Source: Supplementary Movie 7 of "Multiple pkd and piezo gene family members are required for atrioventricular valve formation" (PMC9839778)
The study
The authors use zebrafish mutants to test whether candidate mechanosensor genes, including the pkd family, take part in forming the atrioventricular (AV) valve, between atrium and ventricle.

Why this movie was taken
It is one of a set of calcium recordings of larval hearts, to be compared with wild type. The larva is a pkd1a; pkd1l1; pkd2 triple mutant at 78 hours post-fertilization. The line fli1a:Gal4FF; UAS:GCamP6s puts the calcium sensor GCaMP6s in endothelial cells, including the endocardium lining the heart; signal rises with calcium. Intensity is shown in false colour (no colour key; presumably blue low, red high). Single panel: a maximal projection of spinning disc movies taken at 50 depths, 4 µm apart, and realigned in time. The paper's heart images are ventral views, anterior up, ventricle left, atrium right. 30 ms per frame, 0 to 1800 ms; the bar on top tracks three cardiac cycles. Scale bar 50 µm.

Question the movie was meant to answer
How is the endothelial calcium signal distributed across the heart of this mutant, and does it change during the cardiac cycle?

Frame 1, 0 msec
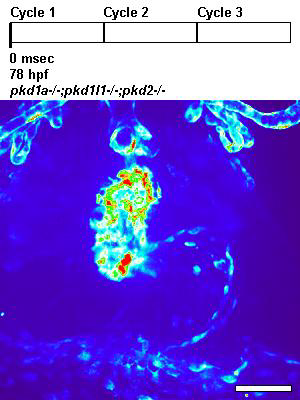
The larval heart pumps blood from the thin-walled atrium through the AV canal into the ventricle, and out through the outflow tract to the pharyngeal arch arteries. Endocardium lines both chambers and will form the valve at the canal. In other zebrafish hearts, reversing flow at the canal drives the valve gene *klf2a* [PMC2773122], and the channels Trpv4 and Trpp2 (Pkd2) modulate endocardial calcium signalling [PMC6779468]. Polycystins (Pkd1-type proteins and the channel Pkd2) are therefore candidate sensors, and this triple mutant tests how endocardial calcium signal looks without these three.

The ventricle is now small and crowded, while the atrium is a wide sac outlined by separate, flattened cells. The ventricle is therefore probably at or near the end of contraction, with the atrium filled. A line of atrial cells leads to the ventricle's side, where a hazy patch of moderate GCaMP6s signal probably marks the AV canal; the ventricle's free end beyond it is then the apex. Signal is high in the ventricular endocardium toward the outflow tract, and strongest in a compact group of cells near the apex, about 25 to 30 µm from the presumed canal. It could be ventricular lining or the ventricular side of the canal region. Atrial cells are much dimmer. Crowding in a maximal projection and uneven Gal4 expression could exaggerate this contrast, so the test is whether the same cells change signal as the chambers reshape over each roughly 600 ms cycle.

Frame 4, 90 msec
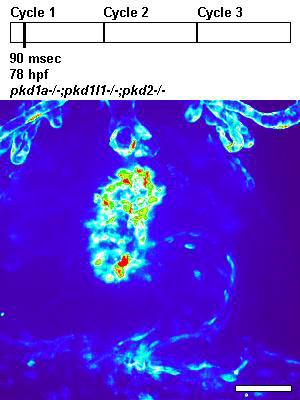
The heart is moving from ventricular contraction into relaxation, while the atrium starts its next beat at the venous pole. The ventricular endocardium holds its crowded shape for about 60 ms, then spreads slightly sideways and opens darker gaps between its cells, as expected when the myocardium around it relaxes. Meanwhile, the endothelium at the atrial inflow gathers into a denser cluster and the adjoining atrial wall lifts toward the chamber, although most of the atrium stays wide. This fits a contraction wave starting at the sinus venosus, where a ring of pacemaker cells lies in zebrafish [PMC3473062].

The strongest group stays at top scale but its brightest area shrinks by about a third, and the endocardium toward the outflow dims too. Less overlap between spreading cells could explain this dimming, and gathering could explain the brighter inflow; GCaMP6s also decays slowly compared with 90 ms. The presumed AV canal patch fades slightly. Strong GCaMP6s signal near the apex therefore outlasts this mechanical transition, with no clear new calcium pulse yet.

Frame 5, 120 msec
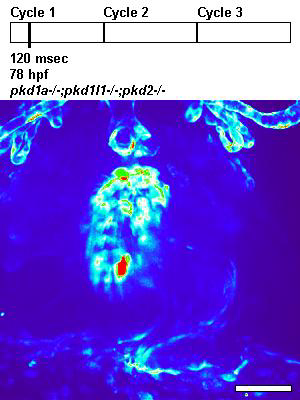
The ventricle is now relaxing quickly and has probably begun to fill. In 30 ms its endocardium broadens by roughly 15 µm and its apex extends about 6 to 9 µm toward the venous pole, while the gaps between cells widen. Streaking along the ventricle's long axis fits cells moving fast enough to smear within one exposure. The atrial wall still encloses a wide sac, so much of this early expansion probably comes from ventricular relaxation, with atrial contraction only beginning to add blood.

Across most of the ventricle, GCaMP6s signal falls as the lining spreads, most plainly toward the outflow; thinner overlap and smearing explain this better than rapid calcium clearance. The strongest group near the apex behaves differently: its two bright patches become one larger area of top-scale signal. That could be a calcium rise as flow and stretch change, or cells smeared or rotated into overlap. Either way, strong signal there is present without these three polycystins. Most atrial cells look fainter, probably because they too are moving.

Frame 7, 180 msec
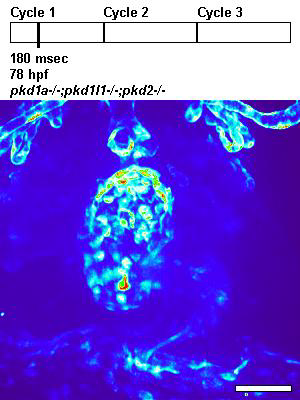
The atrium is now contracting and probably pushing blood through the AV canal, so ventricular filling passes from mainly relaxation to atrial drive. The atrium's outer wall moves inward by at least 10 µm and its thin lining breaks into faint, blurred patches. The ventricle widens further and its apex descends about another 16 µm. Its cells first smear along the long axis, then appear as separate, sharp spots, so the fastest lengthening has probably passed.

The strongest group rides about 16 µm toward the venous pole with the lower ventricle, while the presumed AV canal patch moves less. The group's top-scale area narrows, then shrinks to a small patch. GCaMP6s releases calcium too slowly for 60 ms of clearance to explain much of this (half-decay about 350 ms for the purified sensor at 37 °C [PMC5138832]), so changing overlap or orientation is likelier, which weakens the idea of a calcium rise at 120 ms. The endocardium near the outflow stays bright as its cells spread into an arc, so the regional signal pattern persists through filling without these polycystins.

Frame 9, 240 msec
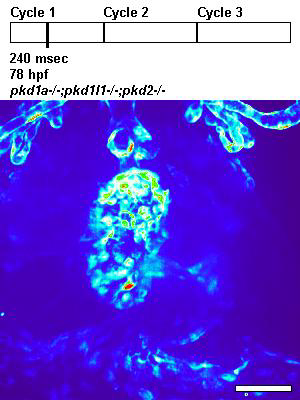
The ventricle has reached its fullest and is probably starting to contract while the atrium finishes emptying. Its sides draw in by roughly 7 µm in all, and its outflow end pulls slightly away from the outflow tract, while its apex has barely moved. Remaining atrial cells shift inward toward the ventricle. This overlap fits the normal sequence, in which conduction slows at the AV canal so that atrial contraction precedes ventricular contraction. The gathered inflow endothelium is already loosening, as if the venous pole relaxes first.

Atrial cells now converge on the presumed AV canal patch, which brightens to moderate GCaMP6s signal. Gathering of the lining could explain this, as could calcium entry as flow in the canal changes.

The strongest group, about 30 µm from that patch, changes shape but stays at top scale, while the endocardium near the outflow dims slightly despite early crowding. One outflow-tract spot brightens, possibly as its wall changes angle; neither change establishes a calcium pulse.

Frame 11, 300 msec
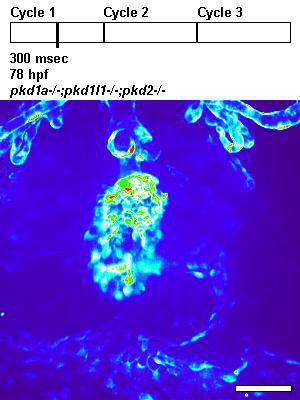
The ventricle is now contracting while the atrium relaxes and refills, so the chambers have swapped roles. The ventricle's apex rises by roughly 8 µm, its outflow end draws away from the outflow tract by about 3 µm, and its lining crowds as the sides close in. The atrial wall moves outward over the same 60 ms, and its cells reappear as separate, sharp spots along a wide arc. Venous return probably fills the atrium, but backflow may too: in the study's brightfield recording of this genotype and age, blood runs back through the AV canal for about 60% of the cycle, starting when the atrium is emptiest. Flow itself is not visible here.

GCaMP6s signal rises across the endocardium near the outflow, with several spots reaching top scale, and modestly in the presumed AV canal patch. The strongest group instead falls below top scale as a neighbouring band of cells brightens. Crowding probably explains most of the rise, although a calcium increase during contraction is possible. The opposite changes argue against one uniform ventricular calcium pulse; the canal keeps its moderate signal without these polycystins.

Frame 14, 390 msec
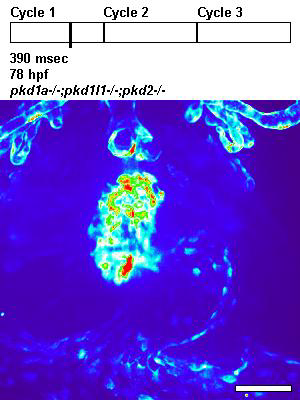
The ventricle continues its contraction, presumably ejecting blood into the outflow tract and, if its valve leaks as in brightfield of this genotype, partly back into the atrium. Its apex rises steadily by about 13 µm over 90 ms, its sides draw in slightly, and gaps between its cells narrow. Atrial cells spread out along a widening arc, as expected in a wall stretched by refilling.

The presumed AV canal patch moves only a few micrometres and keeps its moderate signal, dimming slightly, while the apex slides toward it. This difference fits a canal that enters the ventricle from the side and is held in place while the free end shortens.

GCaMP6s signal rises in the strongest group, whose top-scale area grows steadily, and also toward the outflow. This shared rise weakens the argument from 300 ms against a common ventricular pulse. Crowding of shortening endocardium probably explains much of it; a calcium rise, perhaps triggered by deformation, also remains possible without these polycystins.

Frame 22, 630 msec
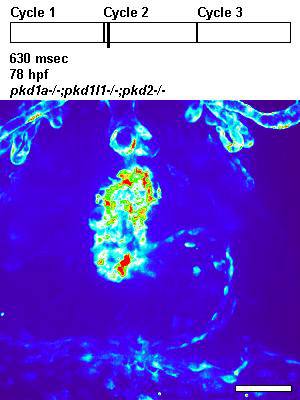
The ventricle finishes contracting, pauses, then begins to relax, while the filled atrium starts its next beat. The ventricle's far end rises about another 8 µm by 480 msec, holds until about 540, then descends roughly 5 µm; its outflow end returns toward the outflow tract. The atrium reaches full width during the pause, and its cells settle into sharp spots, with a row leading to the moderate-signal patch, which supports that patch as the AV canal. By 630 msec cells at the venous pole blur and gather, as at the start of cycle 1, consistent with a new wave from the sinus venosus.

The strongest group's top-scale area peaks near greatest shortening, then shrinks back to two joined patches. This prompt reversal follows ventricular shape more closely than slow GCaMP6s decay would, so crowding probably dominates, although a small calcium rise is not excluded. High ventricular and much dimmer atrial signal recur into the second cycle without these polycystins; only wild type can show whether their level is normal.

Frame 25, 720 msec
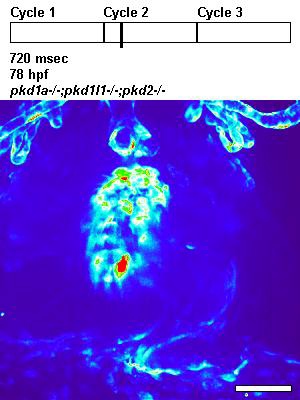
The heart repeats the handover seen around 120 msec: a new atrial contraction begins at the venous pole, then the ventricle relaxes abruptly. Inflow endothelium gathers first, and by 690 msec the neighbouring atrial walls rise as two strands converging on it, while the outer wall stays wide. This order strengthens the case for a wave from the sinus venosus. The ventricle changes little until 690 msec, then widens by at least 10 µm and its apex smears about 8 µm toward the venous pole. Such sudden expansion probably reflects myocardial relaxation and early filling.

GCaMP6s signal falls across most ventricular endocardium as it spreads, and in the presumed AV canal patch as it moves. The strongest group again merges from two patches into one larger top-scale area within 30 ms, while its cells smear along their path. Motion blur or overlap is likelier than a calcium pulse because GCaMP6s responds slowly; recurrence at the same phase does not help decide, since a beat-locked calcium change would recur too. The regional pattern recurs without these polycystins, but a small cyclic calcium change could be hidden by the motion.

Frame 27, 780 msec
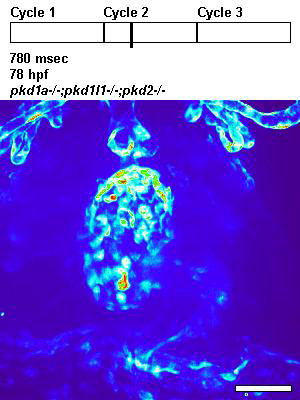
The ventricle is filling again, now with the contracting atrium driving blood into it. Its apex descends by roughly 15 µm and its sides widen slightly. Its endocardial cells streak along the long axis at 750 msec, then reappear as sharp, separate spots by 780, so the fastest expansion is over. The outer atrial wall moves inward by about 7 µm or more, and a few atrial cells reappear nearer the ventricle, as expected in a shortening chamber.

The strongest group rides about 14 µm with the lower ventricle, stretches along its direction of travel, then shrinks to a thin top-scale patch. This matches its behaviour 600 ms earlier and fits motion and changing overlap: the bright area falls several-fold within 30 ms, far faster than GCaMP6s can decay.

The endocardium near the outflow again spreads into a bright arc, one cell reaching top scale as it sharpens. High ventricular and low atrial signal therefore persist through filling without these polycystins.

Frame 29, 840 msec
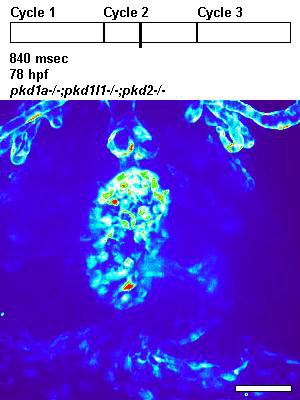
The atrium is finishing its emptying as the ventricle passes its fullest point and starts to contract. The outer atrial cells move inward by about 13 µm, while the gathered inflow endothelium loosens and its strand to the atrial wall breaks up. The venous pole therefore probably relaxes first, as expected if the contraction wave runs from sinus venosus to canal. The ventricle's outflow end and sides draw in by roughly 2 to 4 µm, with its apex nearly still, so contraction has only begun.

The presumed AV canal patch broadens and brightens moderately as atrial cells converge on it. Gathering of canal endocardium probably contributes, although flow-driven calcium entry is possible without these polycystins.

The strongest group is carried another 6 µm toward the venous pole by the last of filling, then turns and edges 2 to 3 µm toward the canal's side as contraction begins, compacting into a solid top-scale spot. The brightest cells near the outflow mostly dim slightly. The outflow-tract spot brightens again, as at 240 msec. These unlike local changes fit beat-locked reshaping better than one ventricle-wide calcium pulse.

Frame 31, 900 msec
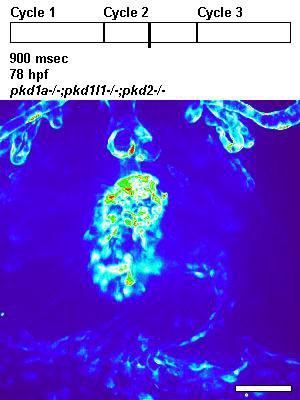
The ventricle is contracting while the atrium relaxes and refills, the same exchange seen at 300 msec. The ventricle shortens from both ends: its apex rises about 7 µm, its outflow end pulls back about 3 µm, stretching the neck toward the outflow tract, and its sides close in slightly. Atrial cells sharpen and move outward until, by 900 msec, they trace a smooth arc, as expected in a wall stretched by blood entering from the veins and perhaps back through the canal.

GCaMP6s signal rises toward the outflow as that lining crowds. The strongest group drops below top scale mainly in the last 30 ms, as the band beside it brightens. That is too quick for GCaMP6s decay, so cells turning or shifting overlap is likelier.

The presumed AV canal patch keeps brightening although atrial cells now move away, which weakens atrial gathering as the cause. Canal walls pressed together as the ventricle contracts could explain it, as could a real calcium rise that does not need these polycystins.

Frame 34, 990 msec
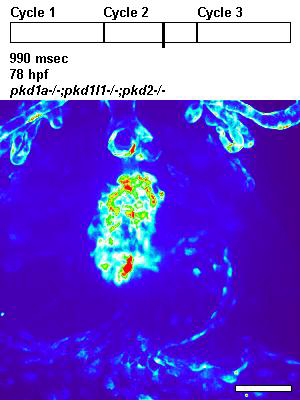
The ventricle is well into contraction, presumably ejecting blood into the outflow tract, while the atrium keeps refilling, as it did at 390 msec. The ventricle now shortens almost entirely from its apex, which rises steadily by about 15 µm; its outflow end stays nearly still, its sides draw in slightly, and gaps between endocardial cells close. Atrial cells near the canal separate and sharpen, and the outer wall traces a longer arc, as expected in a wall stretched by returning blood.

GCaMP6s signal in the strongest group returns to top scale within 30 ms, and the bright area then grows as the apex crowds. The endocardium toward the outflow also brightens, more gradually. The abrupt return suits changing overlap; the slower shared rise could include some calcium entry.

The presumed AV canal patch narrows and dims gently at its atrial side, splitting into strands. The strands suggest that reshaping of the canal contributes, but this fall is slow enough for GCaMP6s to follow, so a small calcium rise at the start of contraction, now decaying, is not excluded. Moderate canal signal still persists without these polycystins.

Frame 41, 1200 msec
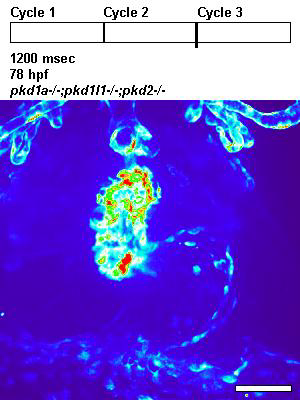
The ventricle completes its contraction, then rests nearly still while the atrium finishes refilling, as in the late part of cycle 1. The apex rises about 8 µm, mostly by 1080 msec, then slips back 3 to 4 µm by 1200. The outflow end moves about 5 µm back toward the outflow tract, shortening the neck between them. This probably marks the end of ejection and the first slow relaxation, since the sides have not yet widened. Atrial cells settle into sharp, separate spots, including a row leading to the presumed AV canal. No new strong gathering at the venous pole is clear yet.

The strongest GCaMP6s group enlarges as the apex crowds, then shrinks modestly; endocardium near the outflow also brightens and stays high. Atrial cells remain dim even when nearly motionless, so blur cannot explain the chamber difference, although crowding and Gal4 expression still could. The canal patch stays moderate and declines gradually, with no separate pulse. Regional endocardial signal thus persists through a second full cycle without these polycystins.

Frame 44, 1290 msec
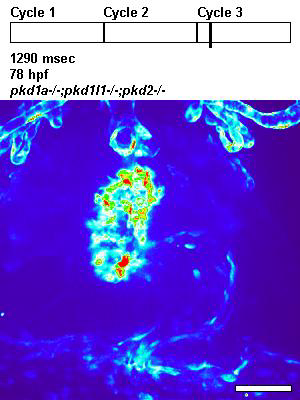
The heart starts its third beat: a new contraction begins at the venous pole before the ventricle has visibly relaxed. Inflow endothelium gathers by 1230 msec, and by 1290 the adjoining atrial wall rises as thin strands while the outer wall stays wide. The ventricle nearly holds its shape until about 1260, then has widened by roughly 3 to 5 µm in all by 1290 as gaps open between its cells; its apex descends only about 2 µm. Ventricular relaxation has therefore just begun, before the abrupt expansion seen earlier at this phase. This order, repeated every 600 ms or so, suggests that regular pacemaking and conduction do not need these three polycystins.

The strongest GCaMP6s group shrinks into two joined patches, and the endocardium toward the outflow dims modestly as it spreads. The presumed AV canal patch and nearby atrial cells also fade, probably from motion. Less overlap explains these small falls well, so they reveal no distinct calcium pulse; the regional contrast persists into the third cycle.

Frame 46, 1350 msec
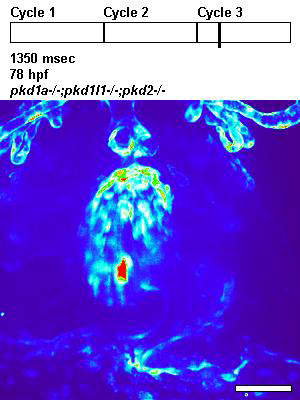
The ventricle now relaxes abruptly and fills, while the contracting atrium begins to add blood. Its apex descends roughly 20 µm in 60 ms, faster in the second half, when its endocardial cells streak along the long axis, as they did 600 ms earlier. The sides widen by about 20 µm in all, mostly on the side facing the atrium, but the outflow end barely moves, so the chamber lengthens mainly from its apex. Inflow endothelium stays tightly gathered, and most atrial cells fade as they move, while the outer wall has hardly come inward. Early expansion therefore again probably owes more to ventricular relaxation than to atrial drive.

The strongest GCaMP6s group merges into one top-scale patch for the third time at this phase, but its centre moves only about 5 µm, much less than the apex; smearing and merging make this a poor guide to where its cells lie. Most of the ventricular lining dims as it spreads and smears, leaving a bright arc near the outflow. This fits changing overlap better than rapid calcium clearance, and the regional pattern persists without these polycystins.

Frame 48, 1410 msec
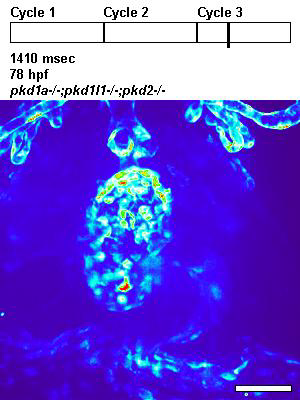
The atrium is now well into contraction and probably drives the last of ventricular filling, while its venous end already begins to relax. The outer atrial wall moves inward by roughly 11 µm. The inflow endothelium and its strand stay gathered until 1380 msec, then loosen by 1410, again fitting a wave that starts, and ends first, at the venous pole. Ventricular expansion is nearly over: its cells stop streaking by 1380, and its apex descends only about another 5 µm and rounds out.

The strongest GCaMP6s group descends about 16 µm, catching up with the lower ventricle now that its cells no longer smear. Its top-scale area shrinks, mostly by 1380, as separate cells appear above and below it. This supports overlap and motion over calcium release from the sensor. The presumed AV canal patch brightens to moderate signal, and the outflow arc stays bright, so the regional pattern survives a third filling without these polycystins.

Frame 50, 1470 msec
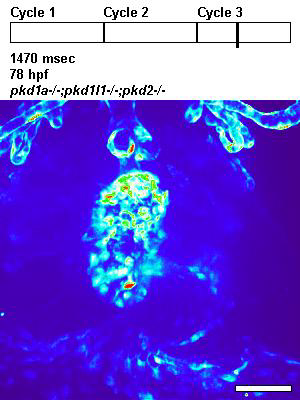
The ventricle passes its fullest point and starts its third contraction as the atrium finishes emptying. Its apex and outflow end each draw in by roughly 4 µm and its sides close slightly, mostly after 1440 msec. Atrial cells near the canal first shift inward, then sharpen into separate spots by 1470, so the atrial wall has probably reached its smallest size and is turning toward refilling. The inflow endothelium keeps loosening into strands.

The presumed AV canal patch brightens steadily and fills out, and the strongest group slides about 4 µm toward it while compacting into a solid top-scale spot. The outflow-tract spot rises to top scale for the third time at this phase, just as the ventricle pulls on the tract, so a change in wall angle or stretch-linked calcium entry could both fit. The nearby arch vessels barely change, so these are local, beat-locked signals that do not need these polycystins; gathering of the lining probably contributes most.

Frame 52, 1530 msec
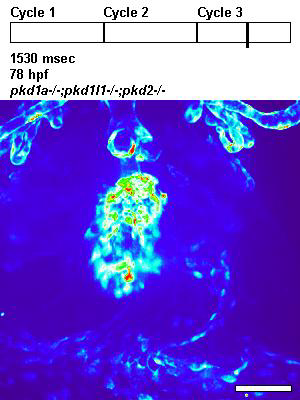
The ventricle is contracting while the atrium relaxes and refills, the third exchange of this kind at the same phase. The ventricle's apex rises by about 8 µm, its outflow end pulls back by roughly 2 µm, and gaps between its endocardial cells close, while the neck toward the outflow tract lengthens. The outer atrial wall comes back as a dotted line of cells by 1500 msec and lengthens into a continuous arc by 1530, as expected in a wall stretched by returning blood.

GCaMP6s signal rises toward the outflow, where more cells reach top scale as the lining crowds. The strongest group's top-scale area nearly vanishes at 1500 msec, then regrows by 1530 as the neighbouring band brightens. A drop and recovery within 60 ms is too quick for GCaMP6s decay, so cells turning or overlapping remain likelier. The outflow-tract spot stays at top scale as the neck stretches, and the presumed AV canal patch holds moderate signal, near its highest of the cycle, so regional signal continues without these polycystins, with no clear new pulse.

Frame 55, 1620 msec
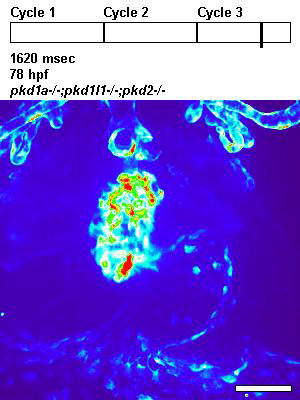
The ventricle is well into its third contraction, presumably ejecting blood, while the atrium keeps refilling. Shortening again comes almost wholly from the apex, which rises steadily by about 14 µm as the sides draw in slightly and the outflow end stays nearly still. The outer atrial wall moves out only 2 to 3 µm, so refilling is slowing. Atrial cells sharpen into a row leading to the presumed AV canal patch, which narrows into strands at moderate GCaMP6s signal, as at 990 msec.

The strongest group grows steadily into one large top-scale area but rises only about 10 µm, so the lining between it and the apex compacts. Endocardium toward the outflow brightens just as gradually. This pace would allow some calcium entry, but a cell projecting from the ventricle's edge dims modestly while its crowded neighbours brighten, and the arch vessels barely change. Crowding therefore probably dominates, and the regional signal persists without these polycystins.

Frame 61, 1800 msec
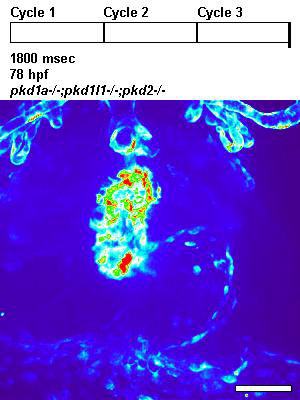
The ventricle finishes its third contraction and pauses as the atrium completes refilling. The apex rises another 5 µm or so by about 1710 msec, holds, then slips back by 1800. The outflow end moves steadily about 5 µm toward the outflow tract, which suggests ejection giving way to early relaxation. Atrial cells settle into sharp spots along a nearly still wall, so the chamber is probably almost full, from venous return and, if the canal leaks as in brightfield of this genotype, from backflow.

The strongest GCaMP6s group enlarges with shortening, then shrinks slightly into two joined patches. The outflow-tract spot shrinks as the neck shortens, so it follows pull on the tract, through wall angle or stretch-linked calcium.

Over three beats, ventricular signal stays high, the presumed AV canal moderate and the atrium dim, with changes that mostly track wall movement. The canal patch was dimmest just before each abrupt expansion and brightest early in each contraction, which geometry or flow-linked calcium could produce. Signal of this kind does not by itself show normal calcium signalling without these polycystins: brightness also depends on sensor expression, and a small beat-locked component may be hidden. Comparison with wild type, corrected for motion and expression, is needed to judge what their loss changes.

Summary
The atrium fills the ventricle through the AV canal, and the ventricle ejects toward the outflow tract. Three similar beats of about 600 ms appear. In each, inflow endothelium gathers first (about 90, 690 and 1230–1290 msec), fitting a wave from the venous pole. The ventricle then expands abruptly (120, 720 and 1350 msec), probably by relaxation, before atrial contraction completes filling. It starts contracting near 240, 840 and 1470 msec while the atrium empties, then shortens mainly from its apex as the atrium refills. It is shortest around 480–540, 1080–1140 and 1710 msec. In the study's brightfield recording of this genotype, blood runs back through the canal for about 60% of the cycle (about a quarter in wild type, one larva each), so refilling here may include backflow.

GCaMP6s signal is high in ventricular endocardium, especially toward the outflow and in one group near the apex. The presumed AV canal is moderate and the atrium dim. Signal rises as the lining crowds and falls as it spreads, so geometry probably dominates. Realignment of depths recorded on different beats limits what beat-to-beat similarity can prove.

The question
The movie answers partly. Distribution is fairly clear: ventricular signal is high, the presumed canal moderate without a strong peak, and the atrium dim, even when nearly still (0 and 1800 msec). Brightness does change during each cycle: crowded ventricles are brighter (0, 1800), while expanding ones are dimmer except for the outflow arc and the apical group (1350). The canal patch is dimmest just before expansion (690) and brightest early in contraction (300, 900). Whether calcium itself changes is unresolved, because overlap, blur and sensor expression also affect brightness, and realignment could hide pulses not locked to the beat.

The study's wild-type recording looks different: cells at the AV canal and outflow tract reach top scale in every frame, and atrial cells are brighter. Here the canal patch never reaches top scale and the outflow tract shows one small spot. Arch vessels look similar in both. This fits weaker canal and outflow signal without these polycystins, but it compares one heart each, of different shape, with unknown display scaling. In the non-beating *tnnt2a* recording brightness barely changes, yet a few cells by the canal are bright, so a bright spot alone does not prove beat-driven calcium.

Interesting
1. One group near the ventricular apex, about 30 µm from the presumed canal, stays brighter than most neighbours, falling below top scale only briefly, as at 300 and 900 msec. Its cells could hold more calcium, express more sensor or overlap. The brightest wild-type clump sits on the ventricular side of the canal, so this group could be displaced canal endocardium. I am confident of the brightness, not the cause or identity. A ratiometric calcium sensor with a valve marker, in several larvae and stopped hearts, would test this.

2. The outflow-tract spot is strong at 300 msec, as the contracting ventricle pulls on the neck, and below top scale at 1350 msec. Stretch could open channels that do not need these three polycystins, such as Piezo, which acts in outflow valve development [PMC6779468], or the wall could change angle. My confidence in a calcium change is low. Three-dimensional tracking with a calcium-insensitive fluorophore, plus Piezo inhibition or mutation, could separate these.

3. The ventricle expands while the outer atrial wall has barely moved inward (1350 msec), suggesting early filling by relaxation. In brightfield of this genotype, forward flow already resumes while the atrium is still wide, which agrees. I am moderately sure of the order, but realignment could affect it. Tracking blood cells alongside chamber volumes, in mutants and wild type, would test filling and whether it depends on genotype.

